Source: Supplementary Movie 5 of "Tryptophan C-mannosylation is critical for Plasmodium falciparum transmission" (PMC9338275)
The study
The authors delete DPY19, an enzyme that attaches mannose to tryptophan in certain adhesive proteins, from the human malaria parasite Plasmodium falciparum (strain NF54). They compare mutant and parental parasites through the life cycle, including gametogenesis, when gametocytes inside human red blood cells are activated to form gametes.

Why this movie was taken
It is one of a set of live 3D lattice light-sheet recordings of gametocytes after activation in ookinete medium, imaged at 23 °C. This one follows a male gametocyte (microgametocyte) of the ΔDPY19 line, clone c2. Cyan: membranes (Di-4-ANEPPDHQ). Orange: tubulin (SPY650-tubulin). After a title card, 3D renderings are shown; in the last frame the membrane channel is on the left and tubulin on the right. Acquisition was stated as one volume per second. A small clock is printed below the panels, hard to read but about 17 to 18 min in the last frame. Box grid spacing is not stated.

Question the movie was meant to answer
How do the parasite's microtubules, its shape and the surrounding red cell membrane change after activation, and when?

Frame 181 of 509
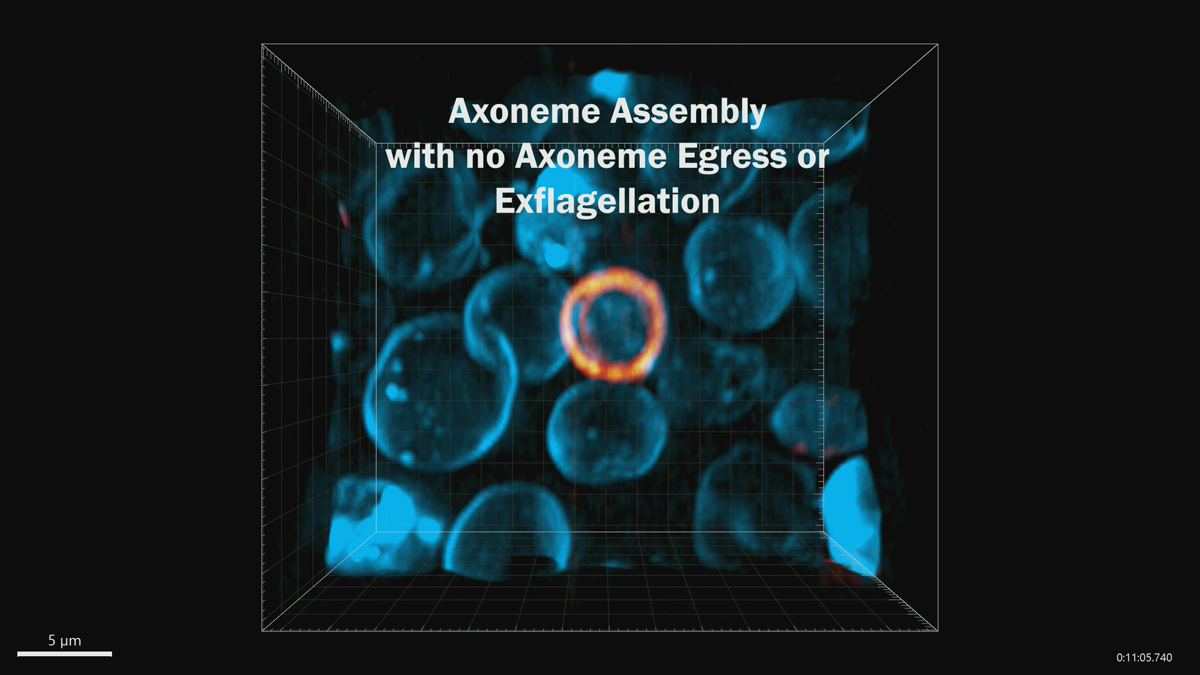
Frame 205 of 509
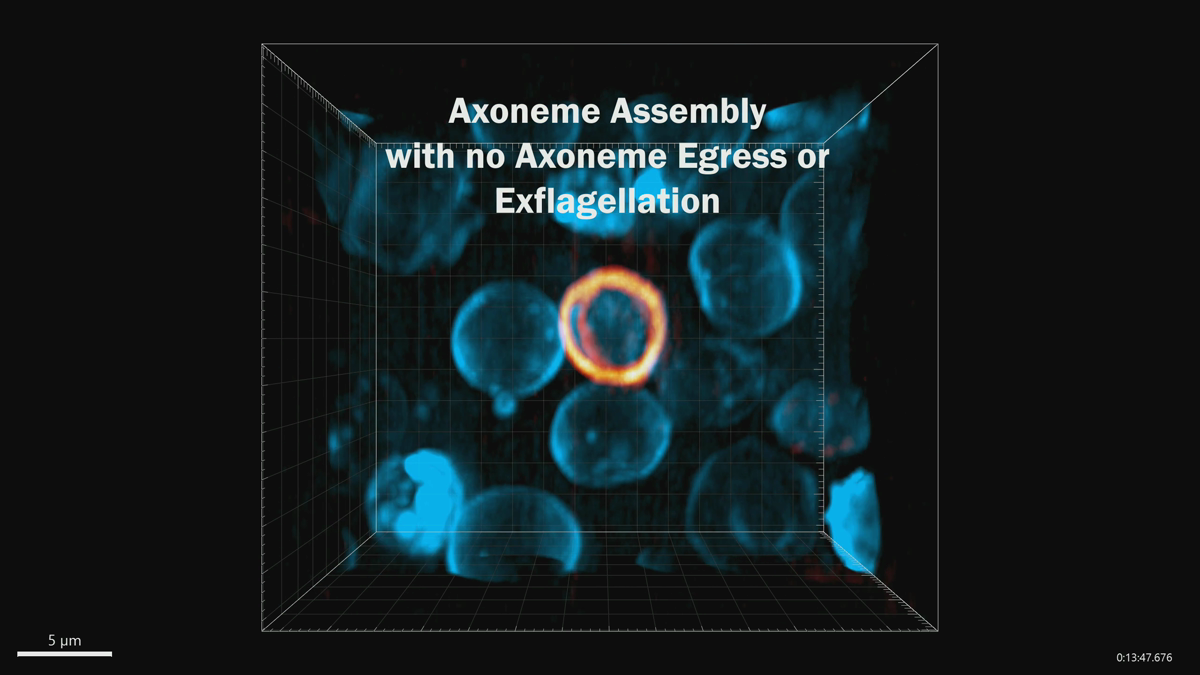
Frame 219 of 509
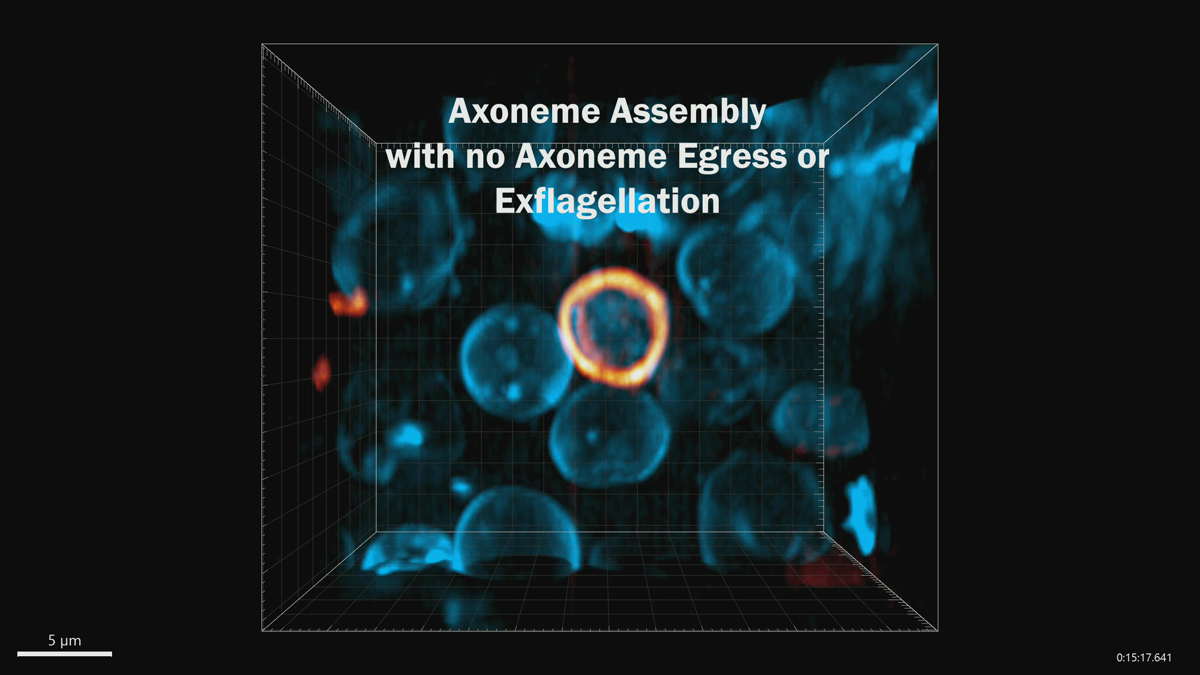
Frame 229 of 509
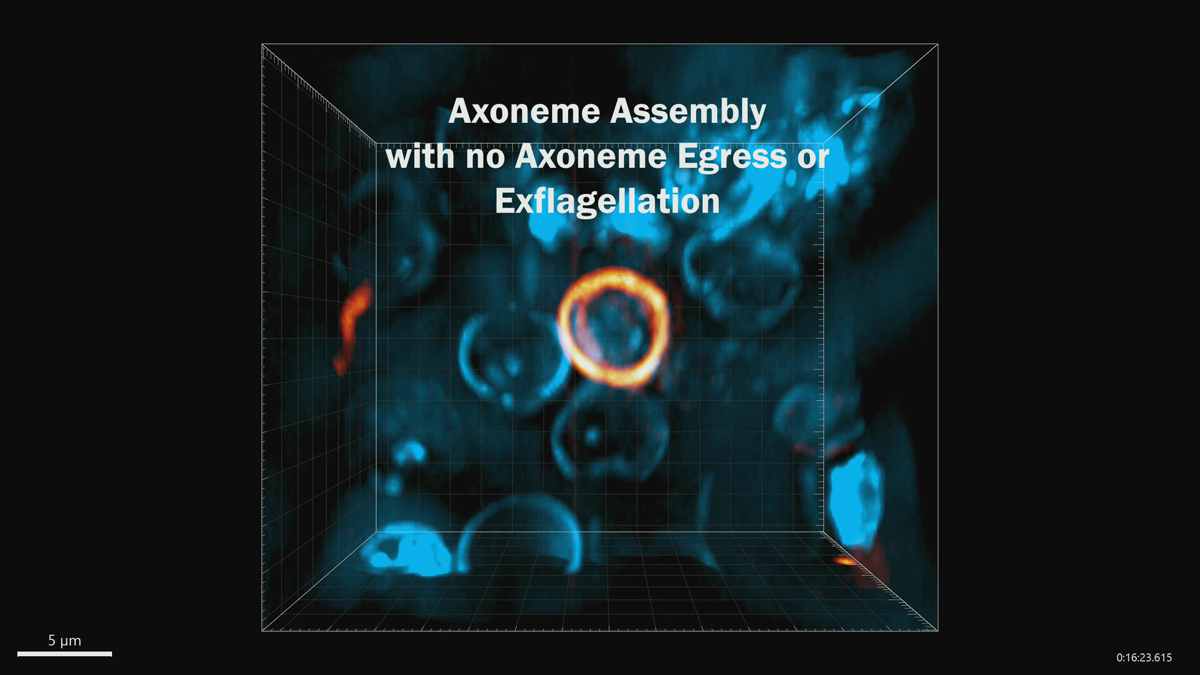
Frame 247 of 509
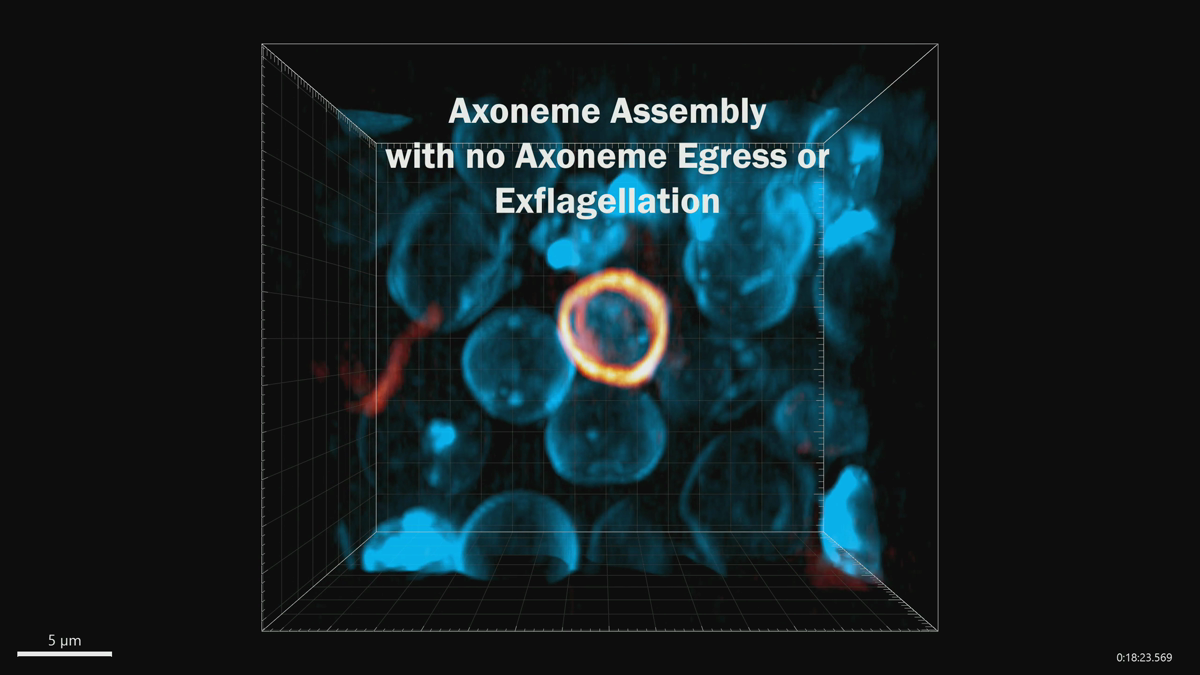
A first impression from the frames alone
Fully coiled axonemes look mechanically silent for about 13 minutes. Seen: from 11:06 to 24:41 the ring keeps its size, position and inner strand, and close neighbours are not jolted. Established: males lacking MTRAP stay trapped but form motile axoneme bundles (PMC5104695), so confinement alone need not stop beating. Inference: this male may have failed to activate motility, beyond or instead of a membrane block. Poor viability or light damage could also do this. Displayed time points are about 6 s apart although one volume per second was stated, so small or regular beating could be hidden.

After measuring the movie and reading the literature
Trapped malaria male's coiled tails look still
In one male malaria parasite lacking the enzyme DPY19, the sperm-tail cores built inside the red cell held one ring shape for over 13 minutes while free gamete tails in the same field moved; whether they had stopped beating, and why, was not tested.

No direct test of beating exists for this cell: nothing was recorded fast, no membrane was opened, viability was not checked. What follows is one male, 1 of the paper's 7 failed DPY19-deficient males.

A male gametocyte builds eight axonemes in its cell body and then starts them beating so that gametes burst out. The marked male in Movie 5 builds them and releases nothing. The first reader noticed that the finished coil looks still, and it is. Frames 181-303 hold 72 distinct volumes. The ring moves a median 0.03 um per volume and its shape changes by 0.009 on a correlation scale. Simulated bending of 0.1 um would have shown; 0.05 um would not. Slow change remains: the ring widens slightly and gains a corner.

The best control lies in the same field. Free tubulin filaments overlap themselves by only 0.20 between volumes, against 0.935 for the ring, and visibly bend. Light, dye and temperature therefore did not stop every flagellum. Coils in other movies are weaker controls. The DPY19-deficient male that later exflagellated scores 0.18 and a failed NF54 male 0.15, but a female without axonemes scores 0.08 simply by tumbling, and the NF54 male of Movie 2, at 0.09, cannot be told from her.

Time points are 11.3 s apart, not 6 s, and Fig. 4 stamps fit 11.4 s. The stated one volume per second does not fit, so the proposed reanalysis is probably impossible. Still, 72 snapshots of a freely bending coil should not look alike (inference).

The likeliest reading is that these axonemes were not beating, about 55%. Small confined waves, or movement along the view axis, remain possible at about 30%. If beating was absent, failed activation and an unhealthy cell cannot be separated. The shape froze near 9 min while tubulin signal rose, which may only be dye uptake.

Trapped MTRAP-null males beat as a bundle, so a membrane block alone need not explain stillness. Without PfMAP-2, axonemes form but stay bundled around the nucleus. So assembly without exflagellation is known; a live measure of stillness in one trapped mutant male is what is added.

The source paper counts failed males, 7 of 14 mutant and 2 of 18 parental, and shows this event in Fig. 4e, but describes no axoneme movement within them. A reviewer asked why the MTRAP-type bundle was missing; the authors credited residual MTRAP. Because parental males fail too, a link from DPY19 to motility is only a lead. Fast bright-field recording of several failed males of each line would decide it.

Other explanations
1. Beating present but hidden: waves held small by confinement, motion along the view axis, or sliding along the coil (about 30%). For: stated lateral resolution is 454 nm; the cell is packed among others; a ring is the relaxed shape of stiff rods in a sphere. Against: a turn of 5 degrees or a 0.1 um wave would show; Movie 4's male deformed its coil and host membrane inside its red cell.
2. Sick or arrested cell, or light or dye effect on this cell. This is a cause of not beating rather than an alternative to it, and is not separable from failed motility activation. For: NF54 also fails in 2 of 18. Against, weakly: filaments in the same field kept moving and ring signal rose, though the rise may be dye uptake.
3. Display artefact or repeated frames (under 3%): 72 distinct volumes remain and neighbours and filaments change among them.
4. The comparison coils move only because their fields are loose. Partly supported: the female scores 0.083 / 0.070, so Movie 2's male (0.089) cannot be told from a passive tumbling cell, and Movies 3 and 4 exceed it by a factor of about two. Only the same-field filaments are free of this doubt, and they are not confined.

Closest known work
Nearest: PMC5104695 (opened): MTRAP-null males stay trapped yet form motile, beating bundles. Same: axonemes made, no egress. Differs: no movement seen here. PMC7368081 (opened): PfMAP-2-depleted males form axonemes that stay bundled around the nucleus, no exflagellation; shown in fixed cells and concluded to be a failure to start beating. Same end state; different gene, live here. PMC8853644 (passages opened): live imaging of coiled axonemes and failed or incomplete egress; no measure of coil stillness in those passages. PMC5824807 (passages opened): in P. berghei, egress can be independent of flagellar movement; PPLP2 mutants have motile flagella trapped in the red cell. Left as new: a live measure of coil stillness in 1 trapped dDPY19 male.

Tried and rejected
Tracking of the NF54 failed male first jumped to the neighbouring female; redone with hand-placed seeds, where touching cells may still leak into the mask. One of its volume pairs scored 0.002, probably a near-repeat. The first frame of the radial trace in a check is a segmentation error; its net shift, starting diameter and outline extremes are not used. One script stopped on a library option. Reanalysing 'native one-per-second volumes' is rejected because Fig. 4 stamps imply 11.4 s. Red-cell correlations in a check include brightness changes, so only shifts are quoted. Movie 1's male was viewed but not measured.

